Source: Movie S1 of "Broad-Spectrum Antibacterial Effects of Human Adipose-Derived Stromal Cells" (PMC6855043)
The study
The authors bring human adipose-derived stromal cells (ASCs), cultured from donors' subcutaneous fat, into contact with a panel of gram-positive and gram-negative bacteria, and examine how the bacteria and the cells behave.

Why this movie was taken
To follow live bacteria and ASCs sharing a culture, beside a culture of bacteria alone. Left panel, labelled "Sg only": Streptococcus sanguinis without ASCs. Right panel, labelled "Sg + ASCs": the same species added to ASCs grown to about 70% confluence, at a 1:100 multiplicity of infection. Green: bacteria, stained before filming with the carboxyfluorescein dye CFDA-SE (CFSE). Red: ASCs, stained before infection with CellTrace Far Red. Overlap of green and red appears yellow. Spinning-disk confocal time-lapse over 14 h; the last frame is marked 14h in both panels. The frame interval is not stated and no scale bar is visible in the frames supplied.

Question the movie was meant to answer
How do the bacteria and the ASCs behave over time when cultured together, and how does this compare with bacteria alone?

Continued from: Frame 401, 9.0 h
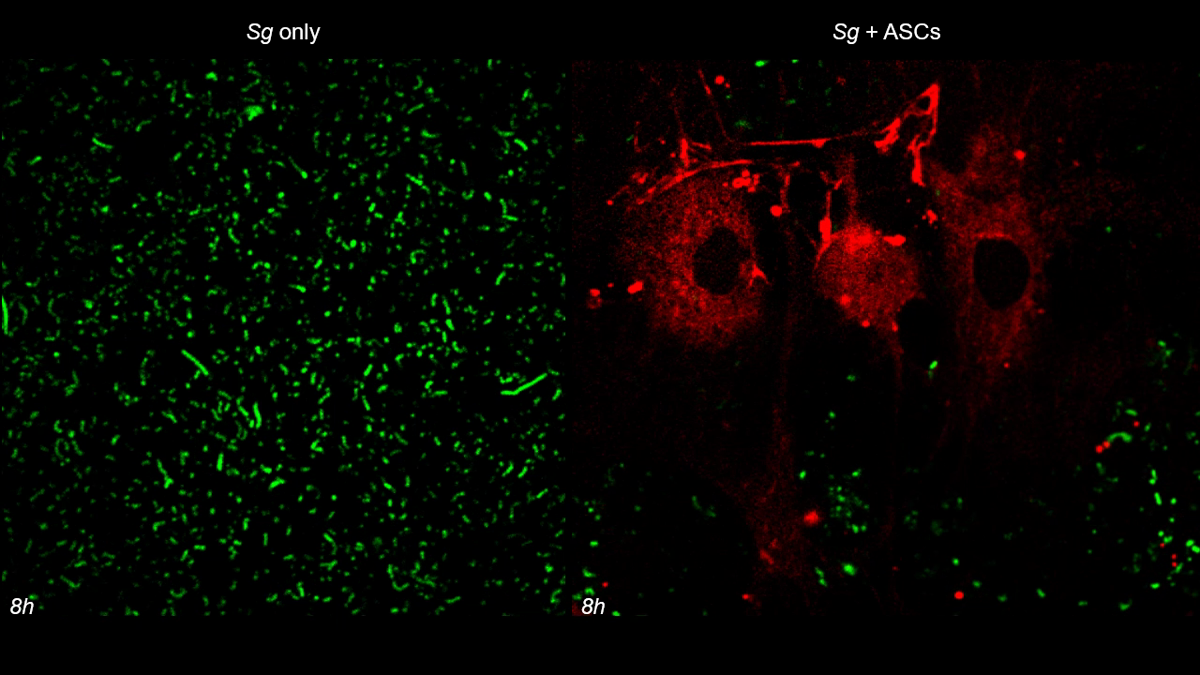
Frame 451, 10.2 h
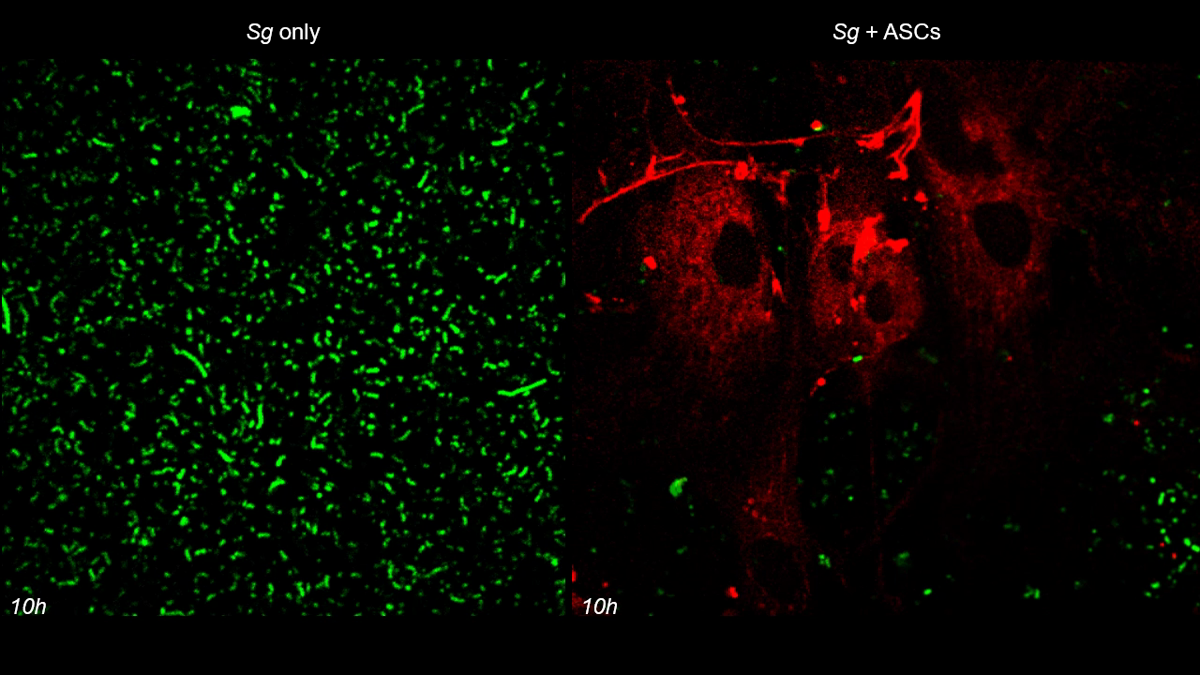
The ASC carrying the branched structure divides, confirming mitosis and ruling out injury as the main cause of its rounding. The rounded cell splits into two lobes between about 9.2 and 9.4 h, fast enough for anaphase and an actomyosin cleavage furrow. CellTrace-poor nuclei then re-form, first in the lower daughter near 9.8 h and clearly in both by 10.2 h, as new envelopes exclude cytoplasmic dye. The daughters flatten against each other and re-extend margins, so this cell can complete division after about 9 h with bacteria, although final abscission is not resolved.

The wedge lies across the furrow and looks bulky again afterwards, so its earlier loss was probably partly focus. A bright bacterium that waited at the mother cell's flank, near her fine retraction fibres, moves beneath the daughters between about 9.4 and 9.8 h. It then lies where the lower daughter re-extends her margin and stays there, probably held by fibres or cell surface. Contact with the cord's upper body lasts only about 0.3 h, and another bacterium overlaps a loose CellTrace-labelled particle above the strand. None of these shows ASC uptake. Bacteria between the lower ASCs become fewer and more scattered.

Bacteria alone brighten abruptly at the end, including unmoved long chains, which indicates focus or signal change rather than growth.

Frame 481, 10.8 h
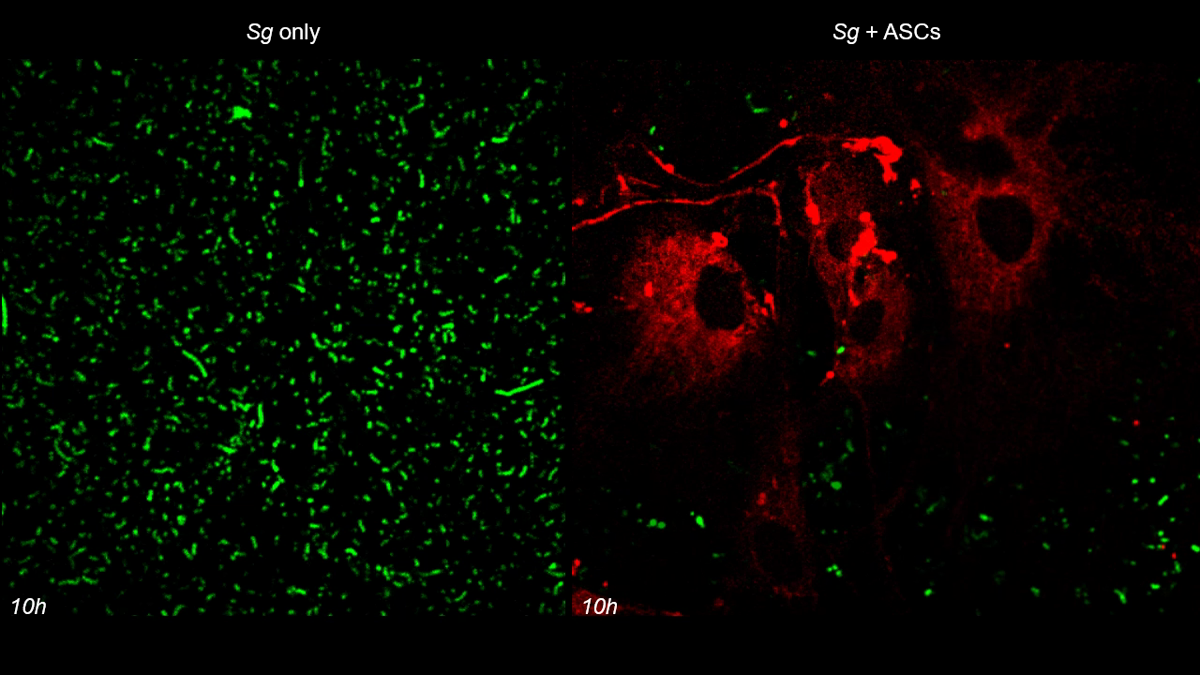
The upper-left ASC is contracting, probably by retracting its trailing cytoplasm or starting to round for mitosis. Its nucleus moves away from the overhead strands throughout, but between about 10.7 and 10.8 h its body shortens faster, its CellTrace brightens and short retraction fibres appear along its inner edge. Its nucleus remains sharply excluded, so nuclear envelope breakdown is not evident and stress-driven retraction remains possible.

The daughter ASCs are re-spreading: the lower one lengthens, the two nuclei enlarge and separate, and a gap opens between the cells beside the wedge. Overhead, the upright strand anchor collapses into a compact clump by 10.6 h while the strand beside it bends, suggesting loss of tension.

One bacterium stays at the lower daughter's margin throughout, near its beaded tail, which favours adhesion over uptake. Bacteria touching the loose particle separate from it after about 10.3 h, so that contact was transient. Bacteria alone change little.

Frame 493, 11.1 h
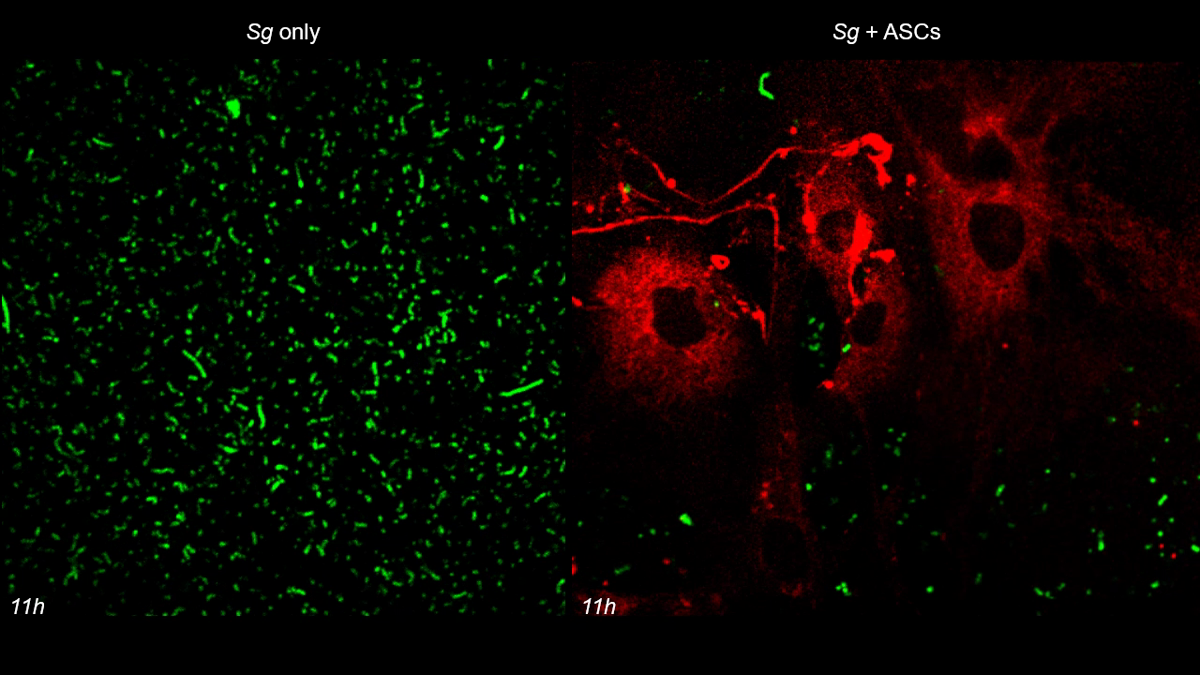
The upper-left ASC is pulling its trailing side away from the daughter pair. Its nucleus moves steadily toward the opposite side, its CellTrace gathers into a brighter perinuclear halo, and its inner edge draws out into beaded strands that converge on a tethered tip. This fits actomyosin-driven rear retraction against adhesions that have not released. A hollow, vesicle-like body is left beside the withdrawing edge, probably a bleb or shed membrane. The nucleus still excludes dye, though its outline is more notched, so mitotic entry remains unsupported.

Between the daughters, the wedge stretches along their boundary and its side knob thins away from it, consistent with tension as they re-spread.

A small bacterial signal appears over the retracting ASC beside its nucleus by 11.0 h and persists: possible uptake, but a bacterium lying above or below would look the same. Several cocci also emerge in the gap beside the daughters, too quickly for growth alone; settling or a focal shift, suggested by reappearing thin ASC sheets, is likelier. The bacterium on the lower daughter's margin stays attached. Bacteria alone change little.

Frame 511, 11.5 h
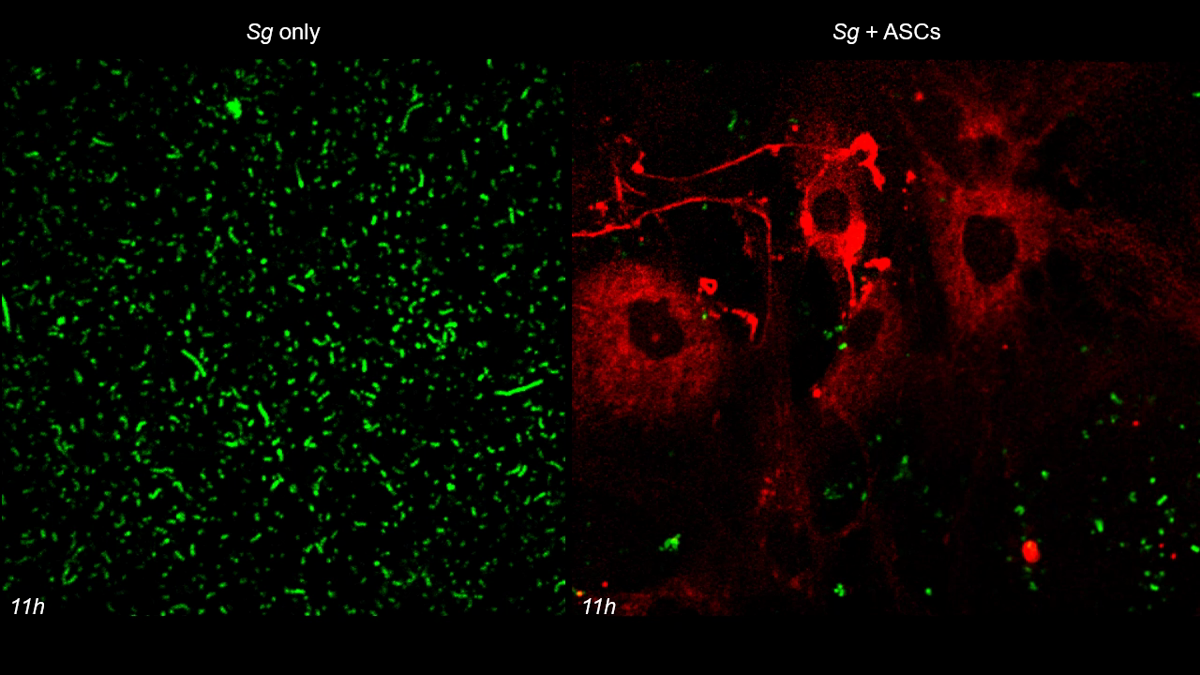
The daughter ASCs are moving apart as they re-spread. The upper nucleus shifts away from the lower, the gap between the cells lengthens, and the wedge gathers at the upper daughter's rear, still joined to its sister by a thin, beaded strand under probable tension.

The upper-left ASC keeps migrating away. Its bright perinuclear halo spreads into a more even, flatter cytoplasm around a well-excluded nucleus, arguing against rounding for mitosis. Its tethered tip holds while the strands between thin, as expected if rear adhesions resist retraction. The bacterium I called possible uptake lags behind the nucleus and ends at the withdrawing margin, so attachment to the cell edge or retraction fibres now looks likelier.

Cocci in the gap beside the daughters are fewer, and several now cluster at the lower daughter's margin beside the persistent bacterium. This suggests local adhesion, though growth or focus could contribute. A bright CellTrace-labelled body appears abruptly at the end, probably drifting debris. Bacteria alone change little.

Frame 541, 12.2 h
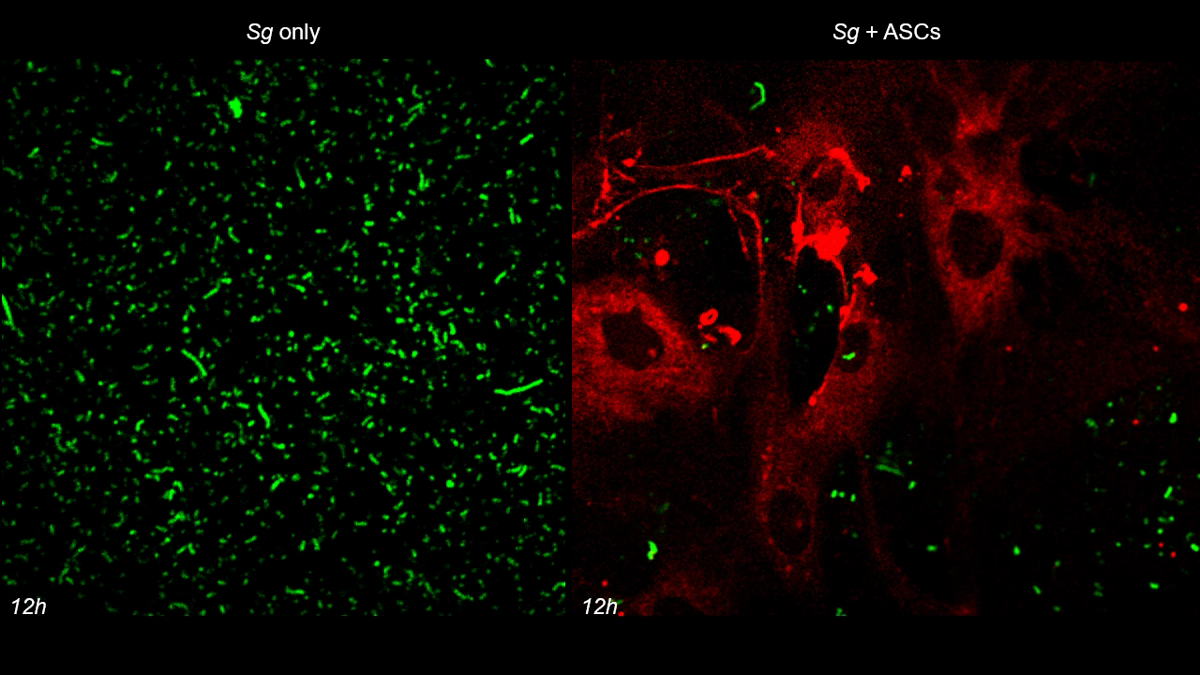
The daughter ASCs keep separating and re-spreading about three hours after dividing. Their nuclei move apart, the gap beside them opens into a smooth-edged oval, and the wedge broadens across its upper end while a strand tightens along its side, suggesting tension along a bridge between the sisters. Below them, another ASC's nucleus and cytoplasm become distinct, through advance or focus. The upper-left ASC's nucleus continues outward without collapse.

The persistent bacterium stays nearly in place while the lower daughter's nucleus shifts toward it, so they now overlap. It reads as a longer short chain, consistent with division or a turn into the plane. It could be inside the cytoplasm, or above or below the cell; entry into the nucleus is not implied.

More cocci appear in the oval gap and, late on, where the upper-left ASC withdrew. Newly exposed space may admit settling bacteria, though growth and focus also fit. The bright CellTrace-labelled body crosses over several ASCs without sticking, supporting drifting debris. Bacteria alone change little.

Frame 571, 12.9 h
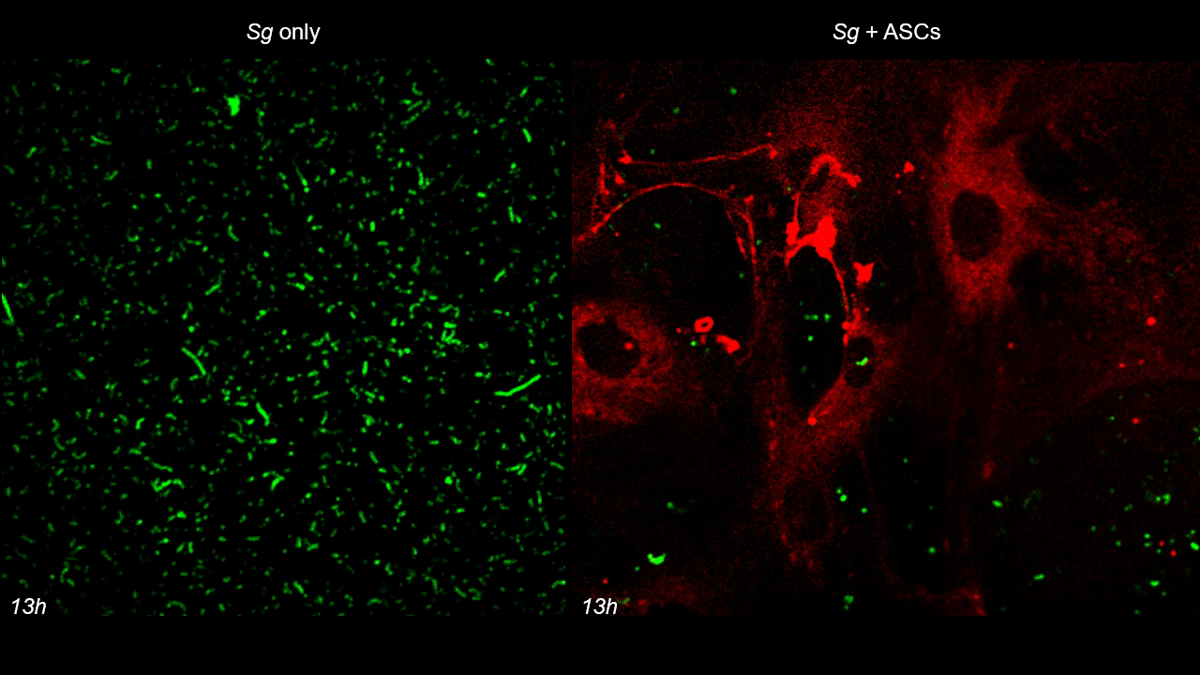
The ASCs keep migrating with no sign of collapse. The upper-left ASC's nucleus moves steadily outward and its trailing cytoplasm withdraws. The hollow body and a bacterium beside it lag behind but shift a little the same way, so they may be loosely tethered to the cell rather than simply left on the substrate. The upper daughter's nucleus shifts toward the overhead strand, and the wedge narrows as the sister connection stays stretched, suggesting continued tension.

The persistent bacterium now travels with the lower daughter's nucleus and bends into a hooked chain. Shared movement strengthens stable association with this cell, by surface adhesion or uptake; its depth remains unknown.

Most other contacts are loose. Cocci in the oval gap change position repeatedly, ending brighter and partly in a row, so passive movement and settling fit better than growth in place. A curved chain above the strands pivots, then is lost at the end through detachment or focus. The round CellTrace-labelled body briefly passes among cocci and leaves by 12.6 h without visibly clearing them, consistent with a drifting cell fragment or debris. Bacteria alone change little.

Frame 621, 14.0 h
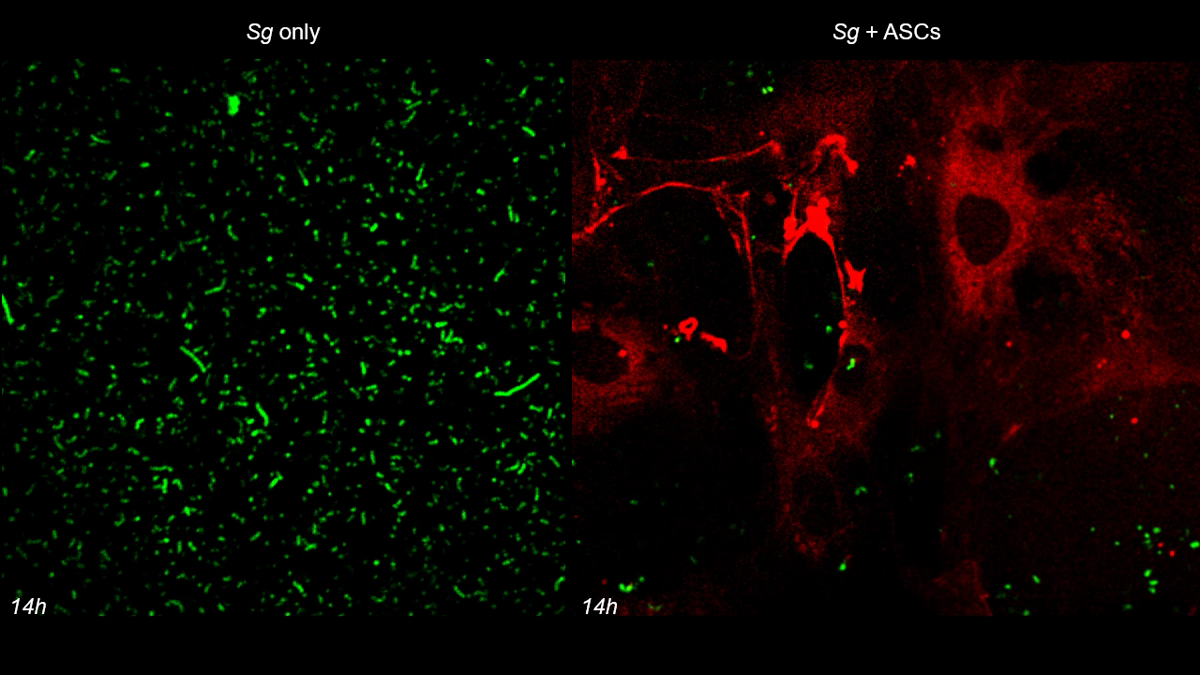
The ASCs end the 14 h still spread and motile. The left-hand ASC keeps moving outward. The hollow body and its bacterium slowly follow, a nearly fixed distance apart, so they are probably tethered to the withdrawing cell. Between the sister ASCs, the wedge moves away from the lower daughter, while their beaded strand stays anchored and the gap lengthens, consistent with a bridge still under tension.

The persistent chain stays with the lower daughter but turns upright and shifts to the nucleus's edge. It is stably associated yet not fixed relative to the nucleus, whether on the cell surface or in a vesicle. A second bacterium holds at the gap's margin from 13.1 h, probably adhering, while others there come and go.

Bacteria alone change little in this interval. Over the whole movie, though, labelled cocci in view have roughly doubled without ASCs and fallen to about a third beside them, while the ASCs survive and can divide. That contrast fits removal or restraint by the ASCs. Uptake and killing remain unproven, since CFSE dilution, focus and possible scale differences prevent a direct comparison of growth.

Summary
S. sanguinis grows as chains. Alone, labelled cocci become more numerous and shorter by about 4 h, consistent with early growth, chain separation and settling. Piece length then holds steady while labelled cocci in view keep rising slowly to about 10 to 11 h, reaching roughly twice the early number, then level off. Division shares CFSE out and cannot add to it, so the rising total signal must come partly from settling or focus. These cocci do not dim steadily after 4 h, so the labelled ones probably divided little then.

Beside ASCs, labelled cocci fall to about a third by the end. A patch between two ASCs peaks at 5 to 6 h, thins to about half by 7.5 h and is almost gone by 14 h.

ASCs stay spread, migrate and remodel bright, branched protrusions. From about 5 to 8.4 h, a branched structure contracts onto the lower ASC, probably by actomyosin traction. That cell rounds at about 9 h, divides near 9.3 h and re-forms two nuclei by 10.2 h; its daughters then separate, still joined by a strand. The left ASC retracts its rear and moves away from 10.8 h. One bright bacterium lies at the dividing cell's flank from at least 8.6 h, moves beneath the daughters and stays with the lower one from about 10 to 14 h.

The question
Partly answered. ASCs survive 14 h with bacteria, keep moving and can divide (8.4, 10.2 and 14.0 h). Labelled bacteria roughly double in view without ASCs but fall to about a third beside them. Dye dilution or loss alone is an unlikely cause if growth and imaging were alike, because the culture without ASCs shows no such fall. This supports restraint or removal by ASCs; in other work, ASCs and their conditioned medium reduced S. aureus colony counts (PMC7367313). Focus shifts explain some losses, and possible scale differences and single fields prevent a growth comparison. Most contacts are brief; the chain on the lower daughter is the best case for adhesion or uptake, which a single plane cannot separate. Killing is not shown.

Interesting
1. An ASC divides after 9 h with bacteria, one of which stays nearby throughout. The infection, at this dose, does not block mitosis in that cell. Division is certain; its generality is unknown. Compare division rates with and without bacteria across many fields.

2. Some long chains of bacteria alone stay bright and in place from 4.8 to 14.0 h. They may be non-growing or dead cells, or chains stuck to the surface. Persistence is clear, dormancy is a guess. Combine a viability dye with a fluorescent D-amino acid, which marks new cell wall, and plate counts.

3. Two brightly labelled bodies that carry bacteria at the start lose that signal while staying bright themselves: a rounded body by 1.8 h and the branched structure by about 3.7 h. In the study's other movie, a similar bright mass, labelled an ASC pseudopod, meets a bacterium and carries it along as it moves over a cell. The structures here may be pseudopods that capture bacteria, and the fading could be breakdown inside them, but dye loss and focus are not excluded. Z-stacks with membrane and LAMP1 (lysosome) labels would test this.

